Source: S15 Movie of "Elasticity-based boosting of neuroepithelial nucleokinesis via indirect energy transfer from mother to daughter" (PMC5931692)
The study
The authors examine how neural progenitor cells in the embryonic mouse cerebral wall move their nuclei and cell bodies between the apical and basal sides during the cell cycle, using live imaging of cultured cerebral walls, mechanical experiments and simulations.

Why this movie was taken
It gives two more examples of live F-actin imaging in a single labelled progenitor cell and its daughter cells. Mid-embryonic (about E13) cerebral walls were sparsely labelled by in utero electroporation with Lifeact-EGFP, which reports F-actin (greyscale, brighter means more signal). No drug treatment is stated. Two examples are shown side by side, each a 3D reconstruction from en face confocal stacks (over 20 µm from the apical surface, 0.5 µm steps). The frames do not label which end is apical. The clock runs from 0 to 230 min over 119 frames, about 2 min per frame; the caption gives 1-min intervals, so the frame spacing is uncertain. Scale bar 10 µm.

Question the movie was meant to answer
Where is F-actin in a progenitor cell and its daughters over time, and how does cell shape change?

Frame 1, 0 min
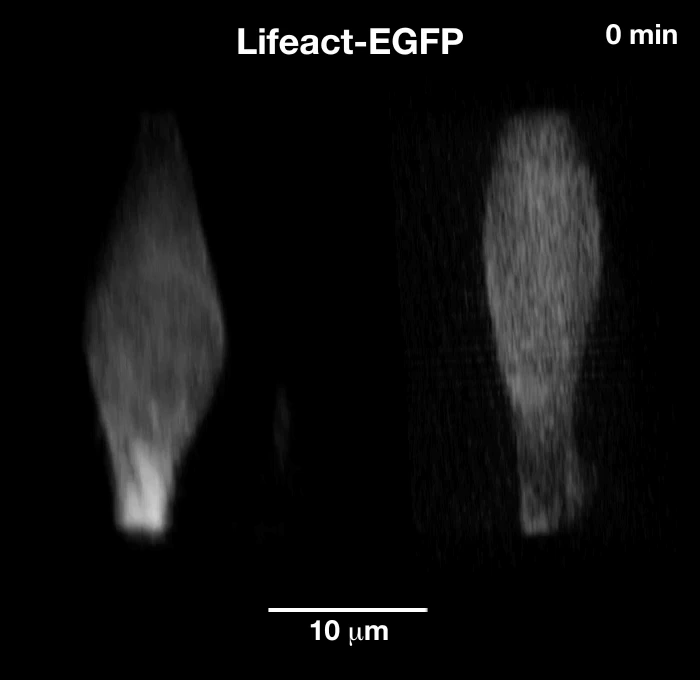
Each of the two cells is a neural progenitor in the embryonic cerebral wall, an epithelial cell that spans the wall from an apical endfoot at the ventricle to a thin basal process. In this tissue the nucleus is known to travel with the cell cycle: it moves apically in G2, the cell rounds and divides at the ventricular surface, and the daughters' nuclei then move back basally. Actomyosin and microtubule motors, together with pushing by crowded neighbours, are candidate forces. Lifeact-EGFP tests where F-actin could supply such force or stiffness as the mother and her daughters change shape.

Neither cell has rounded for mitosis. Each has a swollen body, presumably holding the unlabelled nucleus, that tapers into a short process with a flat end. I take this end to be the apical endfoot, because the left cell concentrates F-actin there, as expected for the junction-anchored actin of an apical endfoot. Its body is widest about 12 µm from that end; the right cell's is nearer 19 µm away, with dimmer, more even signal. Both are probably in interphase, perhaps G2 with the left nucleus further along, but one frame cannot show direction. The opposite ends probably continue beyond the imaged depth.

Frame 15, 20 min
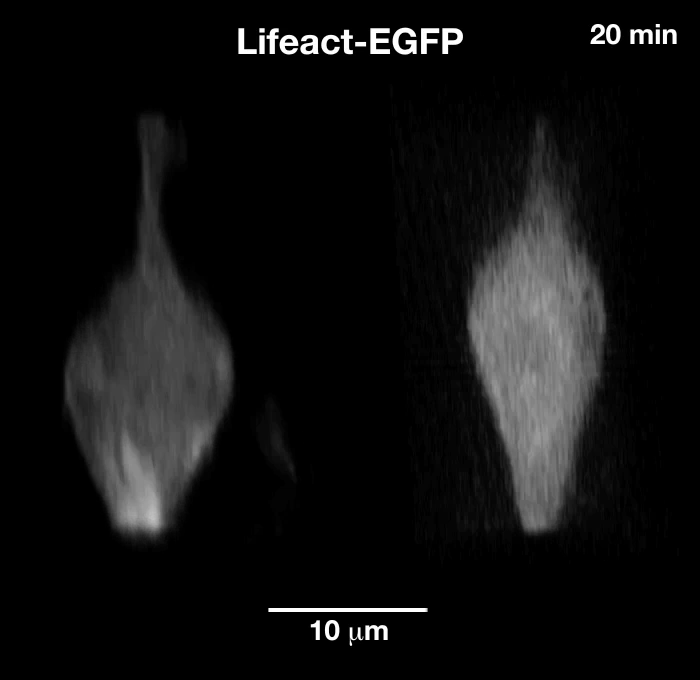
Both progenitors are carrying their cell bodies apically, which supports the earlier G2 reading and makes the flat end more convincingly apical. The left cell's widest point advances from about 12 to 10 µm from the endfoot as the body broadens from roughly 9 to 10.5 µm, probably the start of pre-mitotic rounding. The right cell barely moves at first, then shifts apically by about 6 µm, mostly in the second half of the interval.

Behind each advancing body, the cell narrows to a thin basal process, first in the left cell and later in the right. The soma's contents, presumably including the nucleus, have moved forward. Neither cell shows a strong F-actin band behind the body, so a basal actomyosin squeeze is not evident, though weak cortical contraction, microtubule-dynein transport or neighbour pressure remain possible. F-actin stays richest at the left endfoot, with a new streak along one apical flank. The right cell's signal brightens throughout, which need not mean new polymerisation.

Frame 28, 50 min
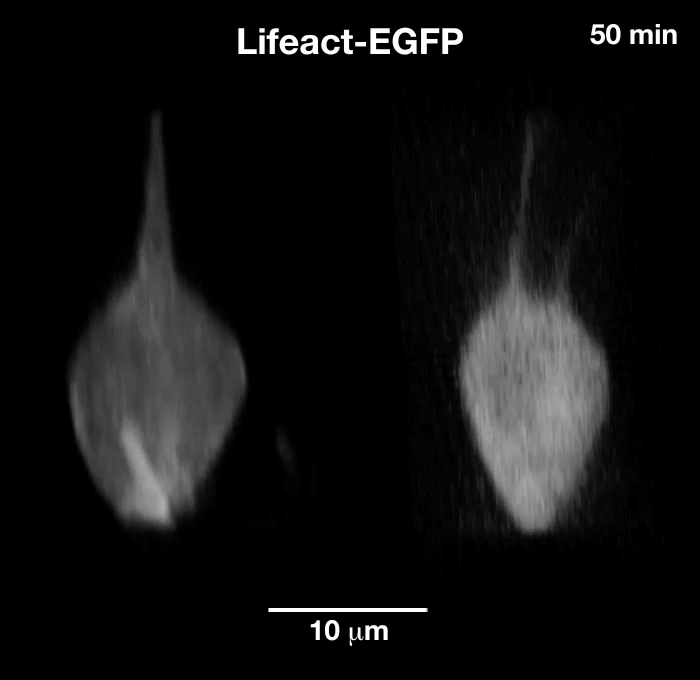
The right progenitor makes more than half of its remaining apical approach while the left one is nearly in place and swelling. The right cell's widest point moves from about 13 to 10 µm from the endfoot, mostly in the first 20 min, then slows. Its rear rounds off as cytoplasm, and presumably the nucleus, leaves the basal process, now a thread. A second fine strand persists beside it from about 40 min, probably a retraction fibre or a split basal process.

The left body still creeps apically by about 1 µm and bulges along its apical flanks. Both cells are probably in late G2 or starting mitotic rounding, though neither is spherical or dividing.

In the left cell, F-actin stays in a bundle about 6 µm long rising from the endfoot, while the flank streak fades. The apical base as a whole loses its lead: it falls from about 1.5 to 1.1 times the mid-body signal as it broadens, so apical actin is being spread out or redistributed before rounding. The remaining bundle could anchor or stiffen the apical process. The right cell advances and rounds without a strong rear F-actin band, so a concentrated basal squeeze is unsupported there, but diffuse cortical tension could still contribute.

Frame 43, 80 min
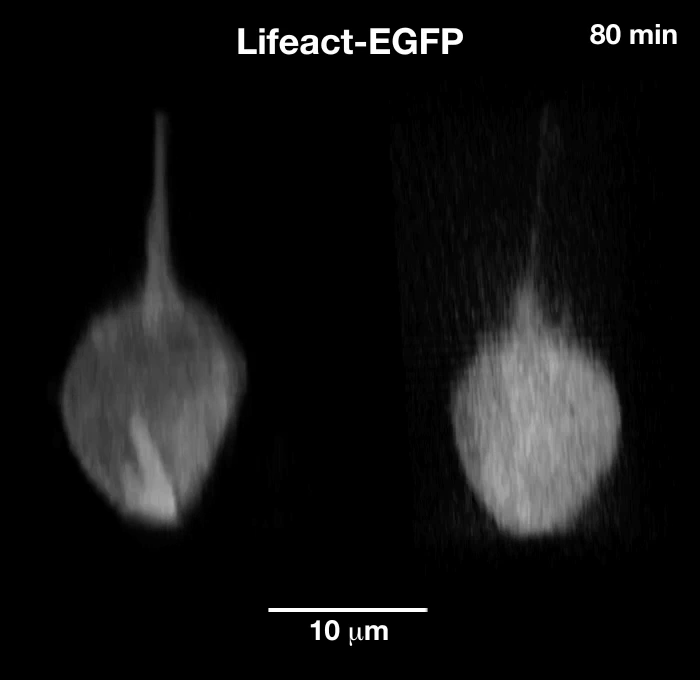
The left progenitor gathers F-actin at the basal pole of its soma, where the body meets the basal process. A bright patch appears beside the neck from about 60 min and peaks near 70–80 min at roughly 1.2–1.3 times the mid-body signal. The process base brightens too, as the process narrows from about 2.2 to 1.4 µm. This could be a local actomyosin contraction that shuts the process and keeps the soma from slipping back, although Lifeact does not report myosin. In zebrafish retina, F-actin gathered beneath the nucleus is reported to drive apical movement (PMC10570144). Here the left body has little distance left to travel, so closing the basal side fits better than driving the main trip. Its basal shoulder settles and the body becomes rounder, slowly enough for late G2 or early prophase. The apical bundle persists.

The right progenitor finishes its approach and rounds up against the apical surface. Its widest point moves from about 10 to 8 µm from the endfoot. As cytoplasm fills the apical taper, the body shortens from about 15 to 13 µm and widens from 9.5 to 10.5 µm. The second basal strand shrinks to a faint stub, while the main process persists as a thread. No basal F-actin patch and no distinct cortical rim are resolved in this cell, though its bright, even Lifeact could mask a thin cortex.

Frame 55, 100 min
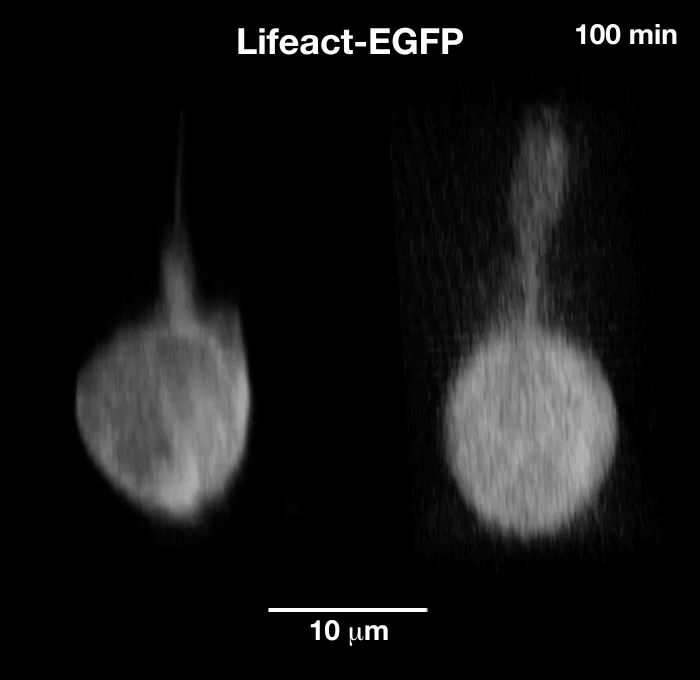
Both progenitors are now rounding, probably entering mitosis, though neither has divided. The right cell loses its basal shoulder and apical taper to become nearly spherical, about 11 µm wide. Its even Lifeact signal still shows no distinct rim, so cortical tension, known to drive rounding with osmotic pressure in other cells, is plausible but not shown.

The left body shortens by 1–2 µm as its basal shoulder flattens. The F-actin patch at its basal pole spreads into a thin flat cap, then falls back to about the mid-body level by about 100 min, so the enrichment is transient. The apical bundle stays sharp for the first half, then spreads into a diffuse patch while F-actin strengthens along the flanks. Rounding is probably dismantling both local accumulations and shifting actin to the cortex, although bundle rotation could contribute. A basal-pointing spike on one flank is probably a protrusion or a tether left by retraction.

Neither cell loses its basal process. The left one thins distally but thickens near the soma. The right one first carries a small bead; then a swelling about 3 µm wide enters from beyond the imaged depth. Because it arrives from the basal side, it is more likely cytoplasm moving apically along the process than soma contents pushed outward; a neighbour's labelled process is possible.

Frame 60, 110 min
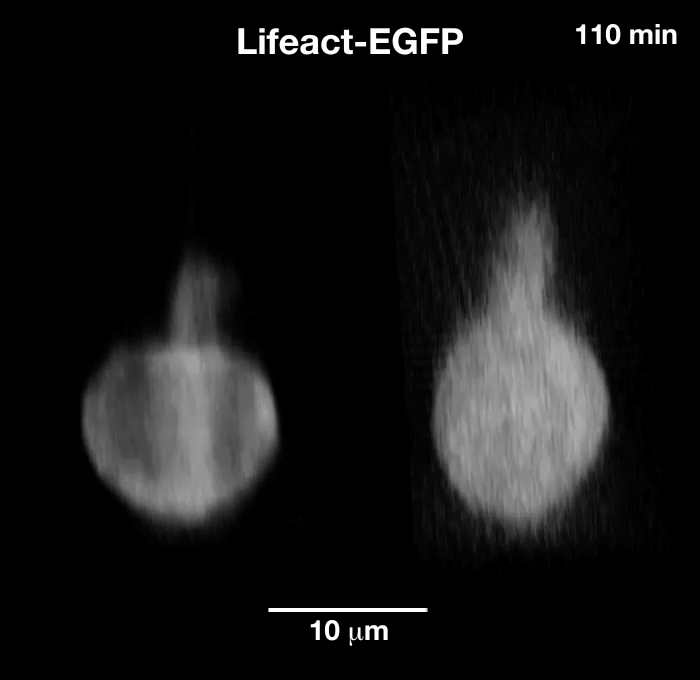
The left progenitor has probably entered anaphase or early cytokinesis. Over a few minutes its patchy F-actin resolves into a band along the apicobasal axis, from the apical base to the flattened basal surface, with dimmer zones on either side. This fits an equatorial actomyosin ring seen edge-on, with the cleavage plane perpendicular to the ventricular surface, but no clear furrow cuts the sides yet. The dim zones may be the spindle and separating chromosomes, which are unlabelled. The body widens from about 11 to 12.5 µm and shortens by about 1 µm, as expected when anaphase elongation lies parallel to the surface. The flank spike is absorbed. The basal process keeps a blunt stub near the soma, and its distal thread dims but stays faintly continuous with it.

The right cell shows no equatorial band. Its basal swelling travels about 6 µm toward the soma, roughly 0.5 µm per minute, and merges with a broadening neck, as expected for cytoplasm returning to the rounded cell. Another Lifeact-labelled progenitor recorded in this tissue sends a similar swelling down its basal process shortly before division, which makes a chance neighbour less likely, though not excluded.

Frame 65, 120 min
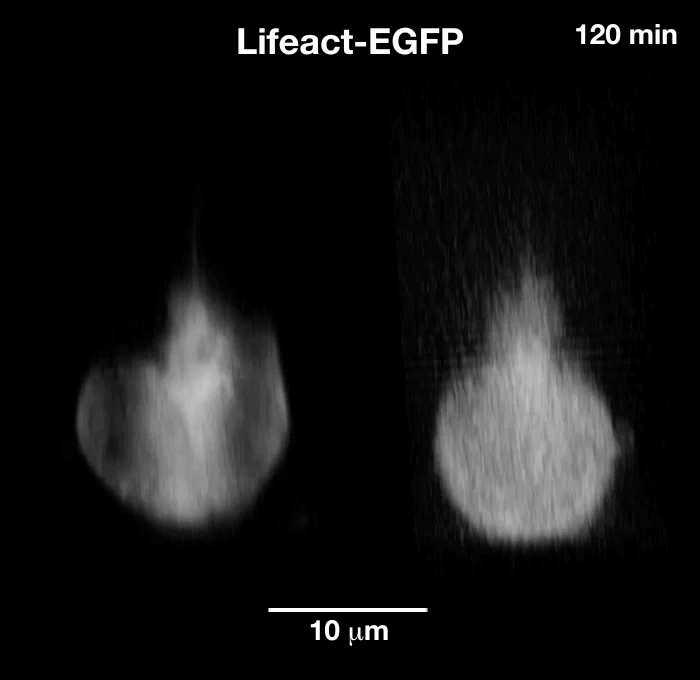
The left progenitor is now in cytokinesis. The band I read as an equatorial ring persists and brightens, and late in the interval the flat basal surface gives way to a notch beside the basal process. F-actin concentrates there in a Y shape. The notch may be the furrow entering from the basal side, or only the valley between basal blebs. The cell widens from about 12.5 to 13.5 µm, while the apical base shows no indentation. Basal-to-apical furrowing is known in neuroepithelia and leaves apical junctions until last.

One prospective daughter pushes out a basal lobe that becomes a shoulder within minutes, probably a bleb relieving cortical pressure. The fine basal thread remains visible beyond the stub, so the process has not been withdrawn; which daughter inherits it is unclear.

The right cell's neck shortens and its body settles apically by about 1 µm, supporting cytoplasm return from the process. It stays round, with a flatter base (possibly the stack edge). Signal rises at its basal pole and a small flank bleb appears at the end, but no equatorial band is resolved.

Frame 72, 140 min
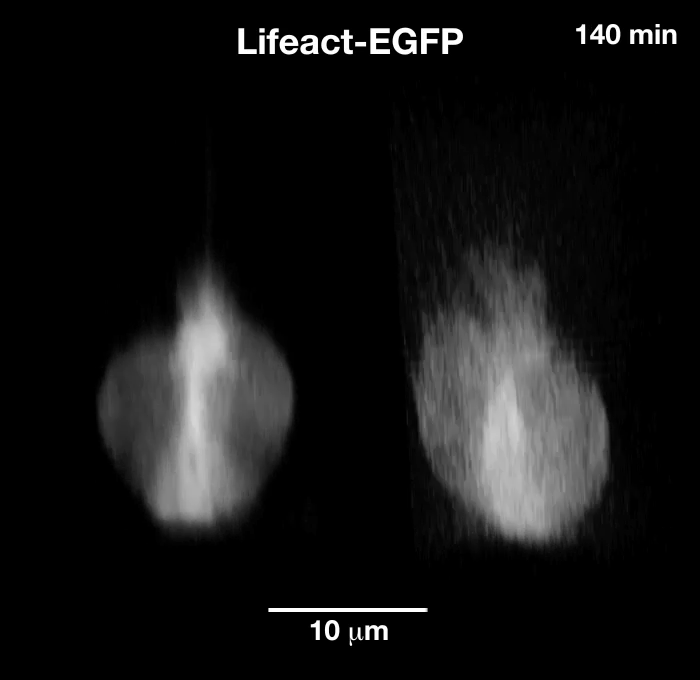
The right progenitor now enters cytokinesis, roughly 25 min after the left. It stays nearly round for most of the interval, then within a few minutes F-actin gathers into a midline band that sharpens into a wedge rising from the apical base. This fits an equatorial ring seen edge-on, with the cleavage plane roughly perpendicular to the ventricular surface. The dimmer sides are the prospective daughters; one swells basally by about 3 µm into a shoulder, through cortical blebbing or early basal expansion. The earlier flank bleb has retracted.

The left progenitor's broad band condenses from about 4.5 to under 3 µm between two smooth lobes, with its brightest core narrower still, and the cell narrows from about 13.5 to 12 µm. The line is probably the closing ring or the new daughter–daughter interface, which Lifeact cannot distinguish. F-actin also collects where this line meets the basal process, and the apical base stays broad and joined. Basal blebs rise and retract beside the process and the notch softens with them, so the direction of furrowing stays uncertain.

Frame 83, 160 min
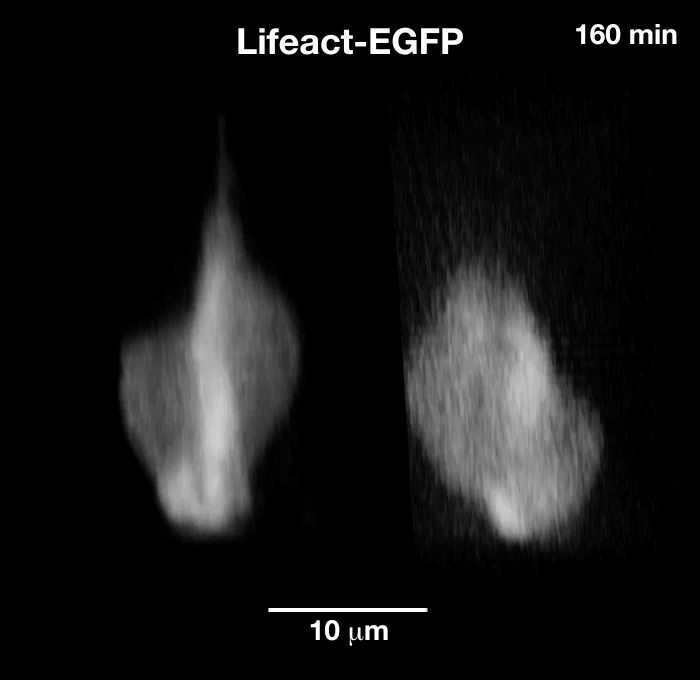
The left progenitor's daughters are becoming unequal in shape and position, probably as they leave mitotic rounding and begin moving basally. One daughter's widest point moves about 3 µm basally as its shoulder merges into the basal process, which thickens into a cone extending 3–4 µm farther, so this daughter probably inherits the process. Her sister stays lower with a blunt basal edge, and her corner bleb appears and retracts within minutes. The F-actin line between them outlasts normal ring closure, favouring a daughter–daughter interface over a still-closing ring. F-actin also stays rich at the shared apical base, consistent with retained junctions.

In the right progenitor, the midline band first lengthens basally, then fades in its middle, leaving an apical spot and a basal flank patch. The ring has probably constricted and partly disassembled, though a tilting interface could look similar. Blebs swell and retract basally, fitting high cortical tension at cytokinesis. One prospective daughter ends up more basal, with a notch on the opposite flank, but separation is not resolved.

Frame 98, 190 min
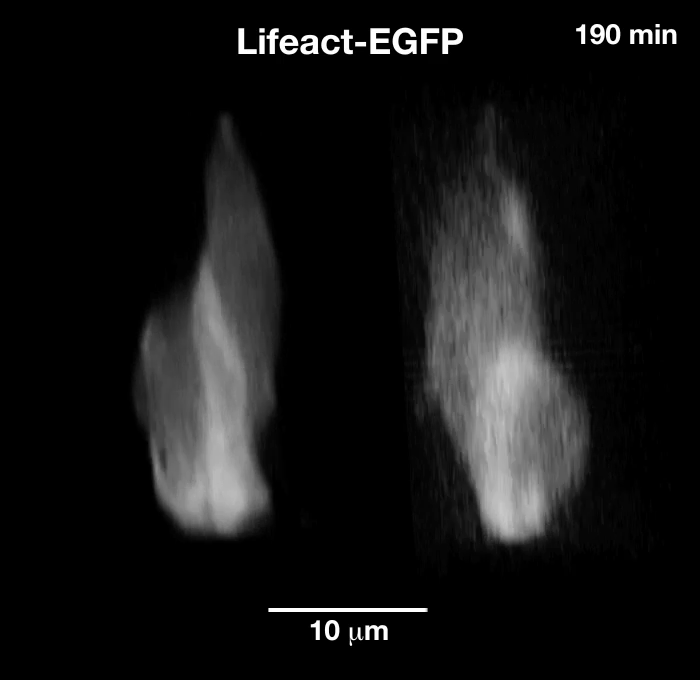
Both pairs are now entering postmitotic basal translocation, with one daughter leading in each. The left leader's widest point moves from about 12 to 15 µm from the apical surface as the process cone fills into a spindle-shaped body, strengthening the case that she inherits the process. Her sister elongates only 1–2 µm basally. In the right pair, two bodies are now distinguishable. One extends about 5 µm basally, starting near 170 min and then advancing at roughly 0.2–0.25 µm per minute, and tapers into a reappearing thread, probably the inherited process. Her sister stays rounded near the surface.

The left pair slims by about 1.5 µm, consistent with lateral pressure from crowded neighbours, though cells shedding mitotic roundness would also narrow. As the bodies clear the surface, the left apical base puts out a short, F-actin-rich foot within a few micrometres of it. Other recordings of this tissue show lamellipodia-like protrusions confined to this subapical zone.

F-actin remains rich at both apical bases, where junctions and rear contractility could each explain it. The left interface slants and dims basally. The right pair's bright strip may partly be overlapping daughters. A small F-actin patch advances with the right leader's basal shoulder, but no contractile band clearly follows either leader.

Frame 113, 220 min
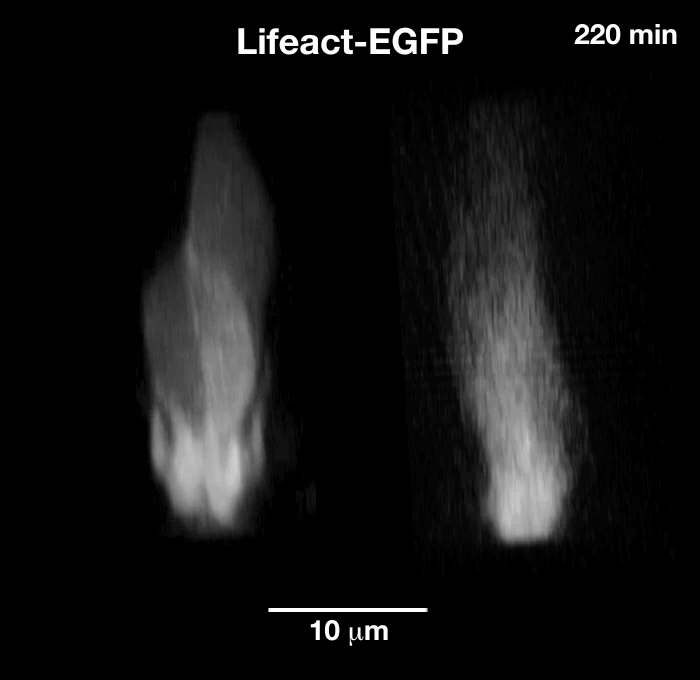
Both daughter pairs are moving their bodies basally and drawing out apical processes behind them. In the left pair, the leader's widest point advances about 3 µm and her basal end now reaches the imaging limit. Her sister follows by about 4 µm, vacating the zone next to the ventricle. Between the bodies and the surface, F-actin fills two adjoining tufts about 6 µm tall, probably the daughters' apical processes. Basal-pointing prongs grow along their flanks, low enough to be the lamellipodia-like protrusions known from this subapical zone, though tethers left by the retreating bodies could look similar.

The tufts could anchor junctions, contract behind the bodies, or simply reflect actin gathered into narrower processes. Neighbour pressure would also narrow this region, so Lifeact alone cannot identify the force.

The left strip widens into a smooth-edged lens whose brightness now about equals the two bodies added together. The daughters therefore overlap along the line of sight there, and the extra F-actin that marked their interface has largely gone.

The right leader extends out of view early. Her sister's rounded flank progressively flattens, fitting basal movement, although rotation and fading signal could contribute. F-actin stays strongest in their shared apical region.

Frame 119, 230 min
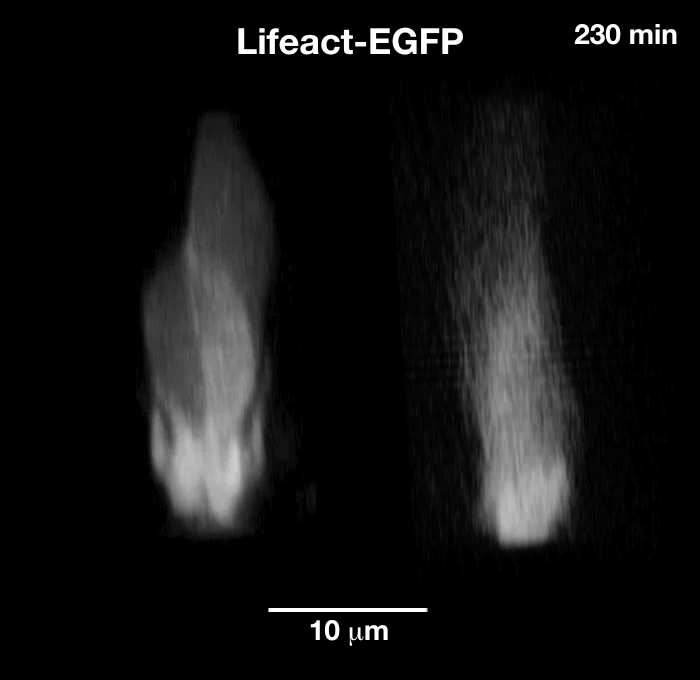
The right daughters keep F-actin concentrated at their apical base while their bodies stay elongated basally, the arrangement the left pair reached earlier. The apical signal becomes lopsided: along one flank it forms a wedge reaching about 5 µm above the surface, present through most of the interval, with a dimmer zone basal to it. This could be one daughter's apical process narrowing behind her departing body, or cortical actin gathering there; with signal this weak and grainy, rotation of the pair is also possible. The bodies make no clear further basal advance, and their basal ends are too faint to follow.

The left pair is unchanged in every detail, so its recording has probably ended on a held image; this is not a pause in migration.

Across both examples, apical F-actin enrichment outlasts division and marks the region behind the departing daughters, compatible with junctional anchorage or rear contraction. Lifeact alone cannot separate either from pushing by neighbours.

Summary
Neural progenitors stay attached at the ventricle while their nuclei and cell bodies shuttle with the cell cycle. Both cells bring their bodies apically during 0–80 min, presumably in G2, each drawing its basal side out into a thin process. As the left cell nears the surface its apical F-actin becomes less dominant and, at about 60–90 min, F-actin gathers transiently at the soma's basal pole while the basal process narrows. Both cells round fully by about 100 min and keep a basal thread. The left forms an F-actin midline band by about 110 min and is in cytokinesis by 120 min; the right follows roughly 25 min later. Both cleavage planes lie roughly perpendicular to the ventricular surface, so both daughters can keep apical contact. From 160 min the daughters lose their roundness and move basally, one ahead of the other. By 220 min the left leader reaches the basal imaging limit and the right leader has passed it, while apical regions rich in F-actin remain at the surface. The left pair is a held still image at the end. Lifeact shows where actin is, not force, so contraction, microtubule motors and neighbour pressure all remain possible movers.

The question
The movie answers this partly: clearly for shape, less so for F-actin. The body goes from spindle or club (0 min) to sphere on a thin basal process (80–120 min), to two unequal daughters (160 min), to elongated bodies (230 min). F-actin is concentrated at the left mother's endfoot (0–80 min), briefly at her basal pole (about 60–90 min), at the division midline (120 min left, 140 min right), and in the daughters' apical regions (160, 230 min). The right mother is nearly uniform before division, with no basal patch. After division, apical F-actin lies behind the departing daughters. Signal adds up through the depth of these views, so thin cortex and overlapping daughters are hard to separate: companion cross-sections of another labelled progenitor show a cortical rim that these side views hide. The visible depth, about 26 µm by the scale bar, exceeds the stated 20 µm, so apicobasal lengths may be overestimated. The force is unresolved, and there are only two cells.

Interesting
1. In the left mother, the apical base falls from about 1.5–1.8 to 1.1 times the mid-body signal by 50 min, and the basal pole then rises to about 1.2–1.3 times it near 70–80 min as the process narrows from about 2.2 to 1.4 µm. Another Lifeact-labelled progenitor from the same study also loses apical and gains basal F-actin before its process thins. Basal contraction may close the process and hold the soma at the surface. I am confident of the pattern in the left cell, but not of its role; the right cell shows none. A myosin reporter, with local myosin inhibition or laser cutting at the basal pole, would test it.

2. In both pairs, the leading daughter seems to inherit the basal process. Earlier work in this tissue found that the inheriting daughter moves more directionally and sooner than her sister (PMC4309187), and these pairs fit that. Confidence is moderate on the left and low on the right, where overlap and dim signal blur the link. A membrane label plus severing the process after division would test it.

3. The right pair shows apical F-actin that its mother lacked: the apical base rises from about equal to the body (160 min) to about 1.35 times it (220 min). Much of this comes from the body dimming as it thins, so daughters may build a contractile or anchoring apical process, or simply keep actin where the cell stays put. Confidence is moderate for enrichment. Ratio imaging against a cytosolic or membrane marker, with local myosin inhibition, would separate these.

